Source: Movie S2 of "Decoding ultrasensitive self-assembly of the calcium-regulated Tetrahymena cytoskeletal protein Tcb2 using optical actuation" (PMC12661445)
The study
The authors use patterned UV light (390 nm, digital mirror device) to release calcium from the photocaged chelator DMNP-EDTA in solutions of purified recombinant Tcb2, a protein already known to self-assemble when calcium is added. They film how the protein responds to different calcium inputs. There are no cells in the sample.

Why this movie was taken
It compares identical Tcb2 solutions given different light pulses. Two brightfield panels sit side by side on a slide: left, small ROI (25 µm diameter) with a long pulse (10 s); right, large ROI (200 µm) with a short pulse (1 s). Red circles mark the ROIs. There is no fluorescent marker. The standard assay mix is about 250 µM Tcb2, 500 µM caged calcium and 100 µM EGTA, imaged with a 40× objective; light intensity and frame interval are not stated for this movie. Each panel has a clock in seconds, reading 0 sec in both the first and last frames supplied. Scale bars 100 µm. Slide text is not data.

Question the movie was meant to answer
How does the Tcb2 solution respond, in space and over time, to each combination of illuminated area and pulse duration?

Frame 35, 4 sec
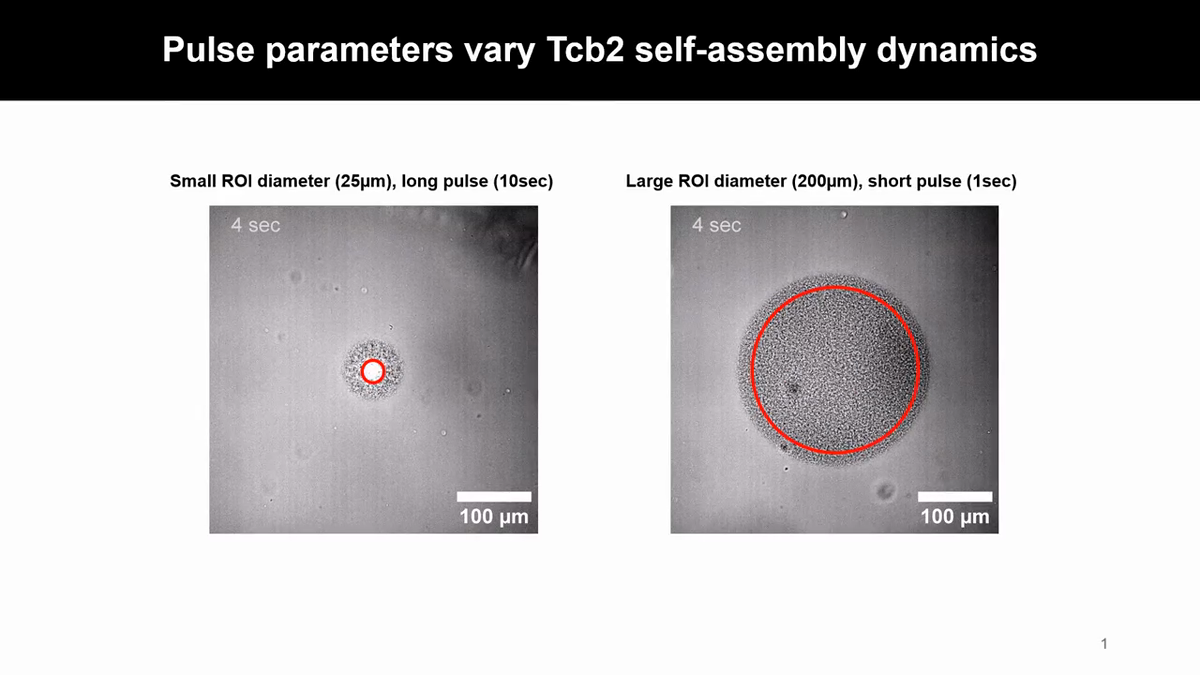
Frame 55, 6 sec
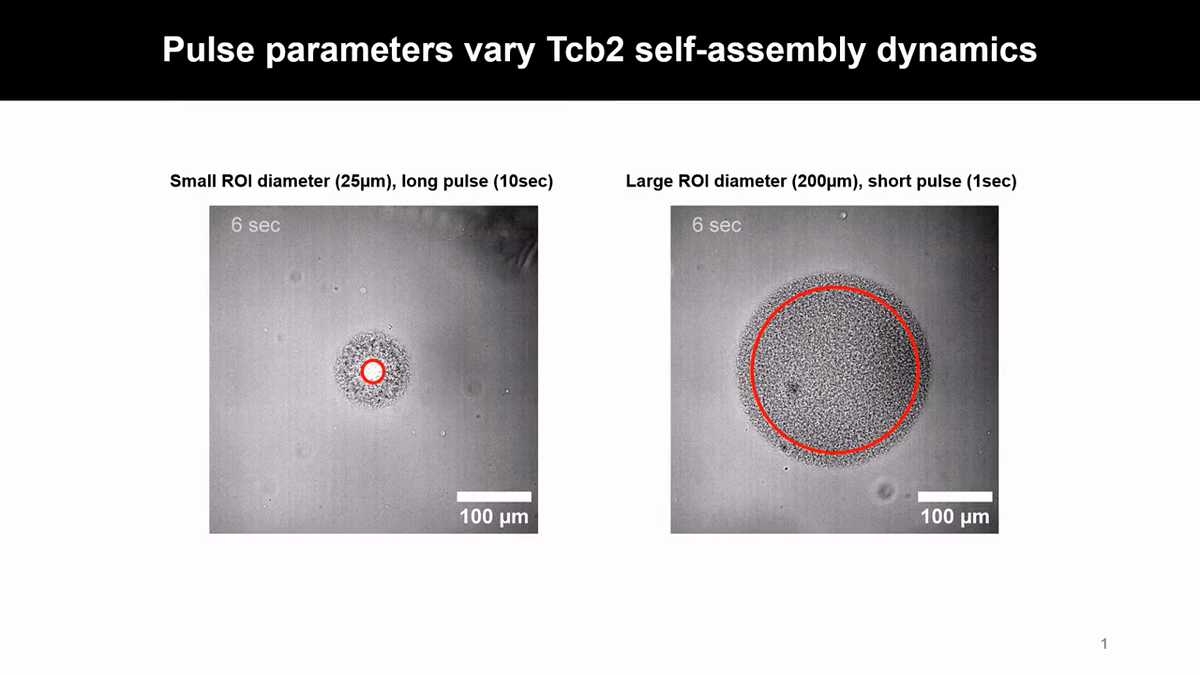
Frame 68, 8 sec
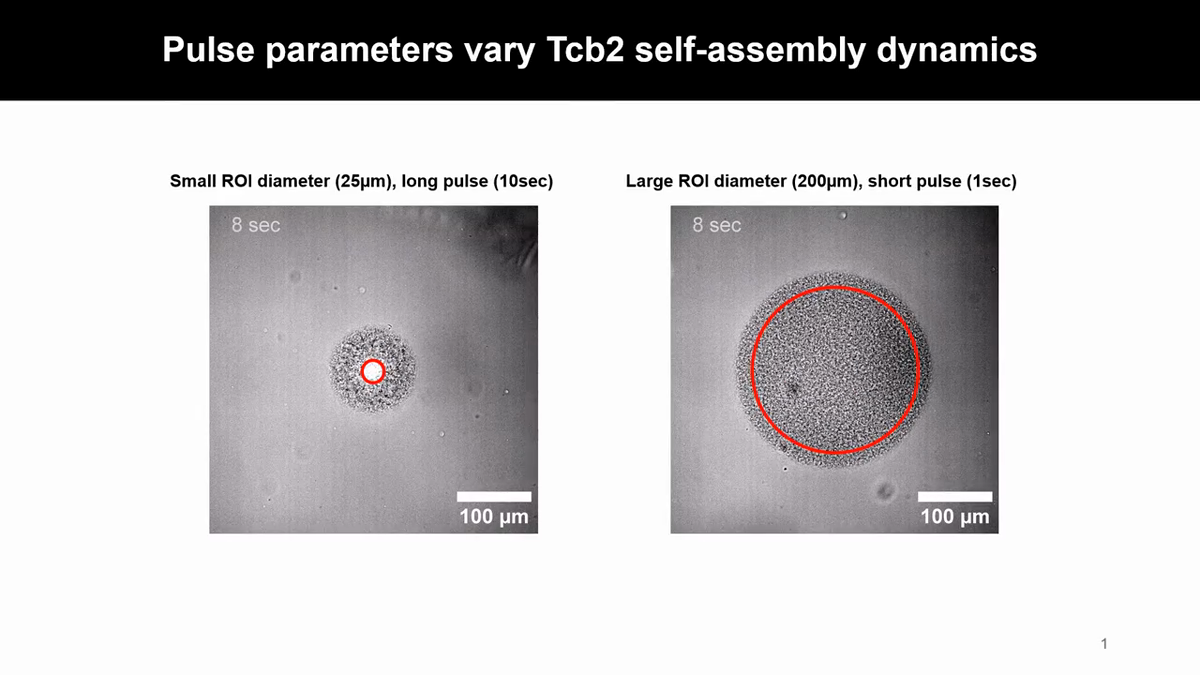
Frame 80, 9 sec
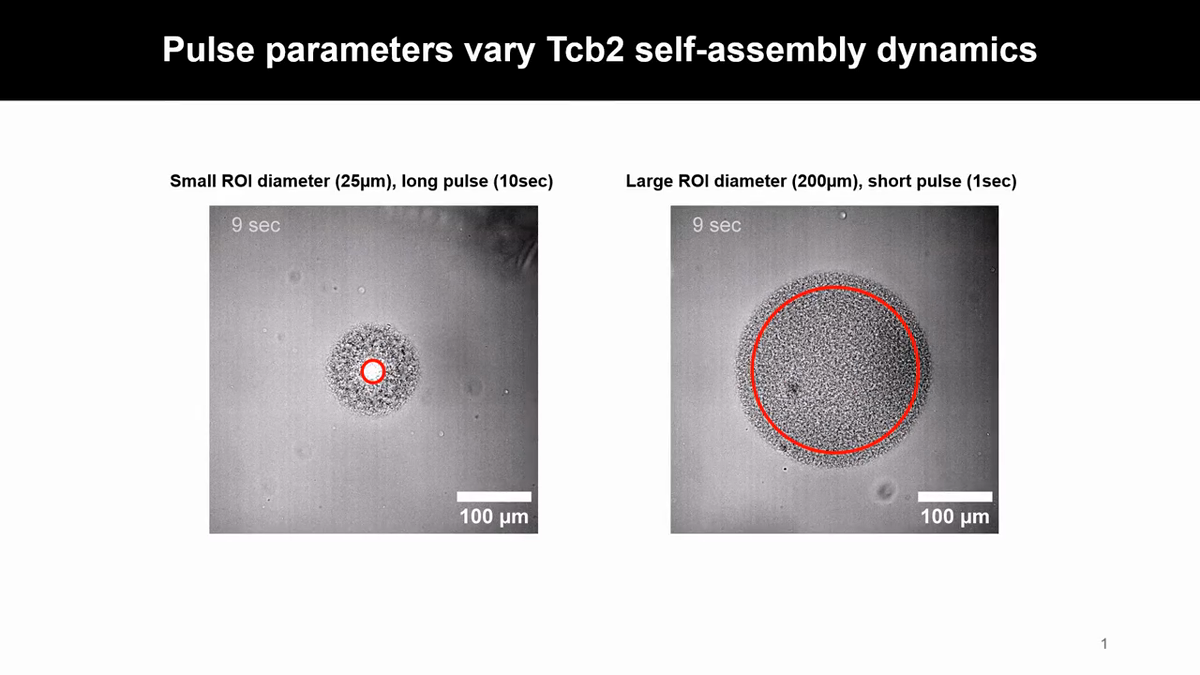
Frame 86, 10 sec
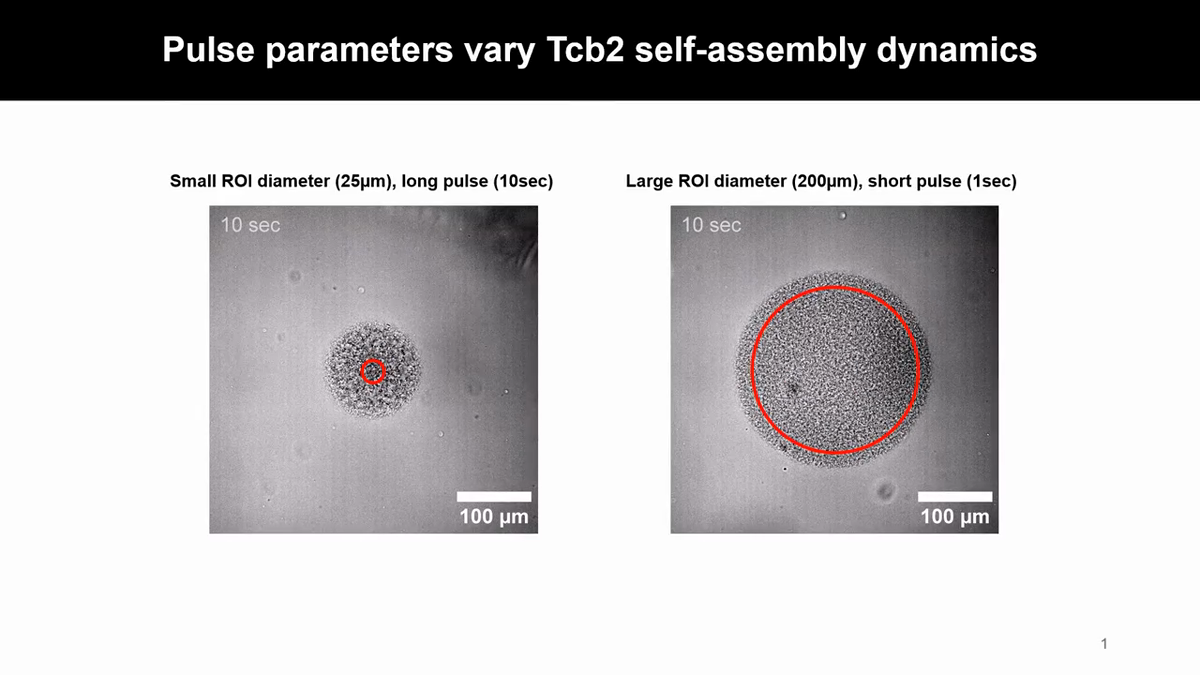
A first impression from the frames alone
A zone of inward contraction travels outward behind the Tcb2 front, then reverses weakly after calcium release stops. Seen (notes 9-14): from about 4 to 10 s, clumps just inside the front creep toward the source at roughly 0.1-0.3 µm/s while the edge moves outward more than ten times faster. The moving zone shifts outward with the front and older inner material nearly stops. The creep fades within a few seconds of light-off, and inner clumps then drift slightly outward. Known (work cited in the notes): sustained uncaging makes Tcb2 networks contract, then relax. Inference: each shell of network shortens once, soon after it loads calcium, so contraction would depend on fresh calcium loading rather than total calcium. No motor or ATP is listed in the assay. Total displacement is only about 1 µm, so confidence is moderate.

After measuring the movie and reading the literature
Calcium-triggered protein gel contracts just behind its edge
In one recording of a small lit spot, the Tcb2 protein gel grew outward while material just behind its edge crept inward by about a micrometre and later drifted slowly back; a sister study has already reported and explained such a moving contraction zone.

A solution of Tcb2 turns into a clumpy gel where light frees calcium. In the small-spot panel of Movie S2 the gel edge spreads for about ten seconds. The question was whether material behind the edge moves the other way.

In this one recording it does. Patch tracking with common drift removed shows a ring of inward motion that travels outward, 9-13 pixels behind the front. Its peak speed falls from 0.37 to 0.19 pixel per second, roughly 0.5 to 0.25 µm/s, while the front moves about ten times faster. Once the ring has passed, older material almost stops. At light-off there is no jump, which argues against heating or glare. The creep fades over three to four seconds; inner clumps then drift outward and nearly regain their starting positions by 33 s. The reversal is slow rather than small.

A motionless real texture given the same changing contrast shows almost no inward motion inside the front, and the edge biases the reading outward, the opposite sign. An imposed inward shift is recovered. A noisier synthetic texture scattered by up to about 0.1 pixel radially, so the smallest late values are less secure.

The motion did not repeat: none of three other wild-type recordings shows it during growth. Movies S1 and S4, with 50 and 100 µm spots, have growing fronts without it, although imposed shifts of the same size were recovered there. The large-spot panel lacks it too. After light-off, S4 and the large spot creep slightly inward, not outward. Spot size, duration and intensity differ together, so the cause is open.

The source paper measures boundary radius and calcium loading, not internal motion. Its Figure 1C kymograph has outer streaks that seem to lean inward, without comment.

A sister paper, PMC13035854, already describes the phenomenon: newly formed network at the boundary contracts inward, the zone moves outward with growth, the interior is static, and the network expands after light-off. It reports similar speeds and models fresh calcium binding as shortening the molecules. The reader's inference is essentially that published explanation.

I judge it the best one, at about 65%, largely on that paper's evidence. Calcium and molecular length were not measured in this movie, and coarsening or syneresis could give similar motion. The larger spots show that 'each shell shortens once when loaded' is not a sufficient rule. What remains as possibly new is a dependence on spot or pulse, and a slow return, from single recordings. The observation is real, and already known.

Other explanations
1. Tracking artefact from brightening or the moving edge: for, the edge biases tracking; against, the bias is outward and near zero where the motion is measured with real texture. About 4%.
2. Thermal lens, focus or glare: for, the light is on during most of the creep; against, no jump at light-off, motion continues 3 s, and the peak travels with the front. About 4%.
3. Coarsening or syneresis of a fresh condensate, drawing material to the older, denser side with no change in molecular length: for, clumps coarsen and the same kinematics would follow; against, the nearly complete return is harder to explain. Not separable here. About 22%.
4. Bulk flow or chemical-gradient drift of clumps: for, a slow whole-field translation exists; against, it is removed in the fit, and the motion is confined behind the front. About 5%.
For the outward phase alone, uneven dissolution that changes clump shape remains possible, about 25%; uniform fading is excluded by the static control.

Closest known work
PMC13035854 (Nat Commun 2026, 'Light-induced assembly and repeatable actuation in Ca2+-driven chemomechanical protein networks'; opened). Same: Tcb2 with light-uncaged DMNP-EDTA, inward contraction localised near the boundary by PIV and kymograph, a velocity peak moving outward with the front, a static interior, outward relaxation after light-off, and fresh calcium binding at the periphery as the cause. Different: mainly 75 µm spots, DIC, a different preparation, relaxation described as quick. Left as new at most: little or no contraction around larger spots in the present assay, and the 3-4 s residual creep with slow return, one recording. PMC12661445 is the source paper (opened). PMC5067607 (actomyosin gels and boundaries) was seen in search results only, not opened.

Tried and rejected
A first PIV script gave no output and the first synthetic controls returned NaN; both were rewritten. Larger patches (half-width 9 px) give large false outward readings at the edge, so only radii inside the front are used. Near-duplicate frames in the main movie were handled by averaging 3-5 frames. S3 brightfield was not tracked because of uneven frame timing. S4 EF4 forms no network, so gives no texture. Not possible with these data: calcium imaging in the same panel, bead tracking, repeated pulses, matched spot size and duration.

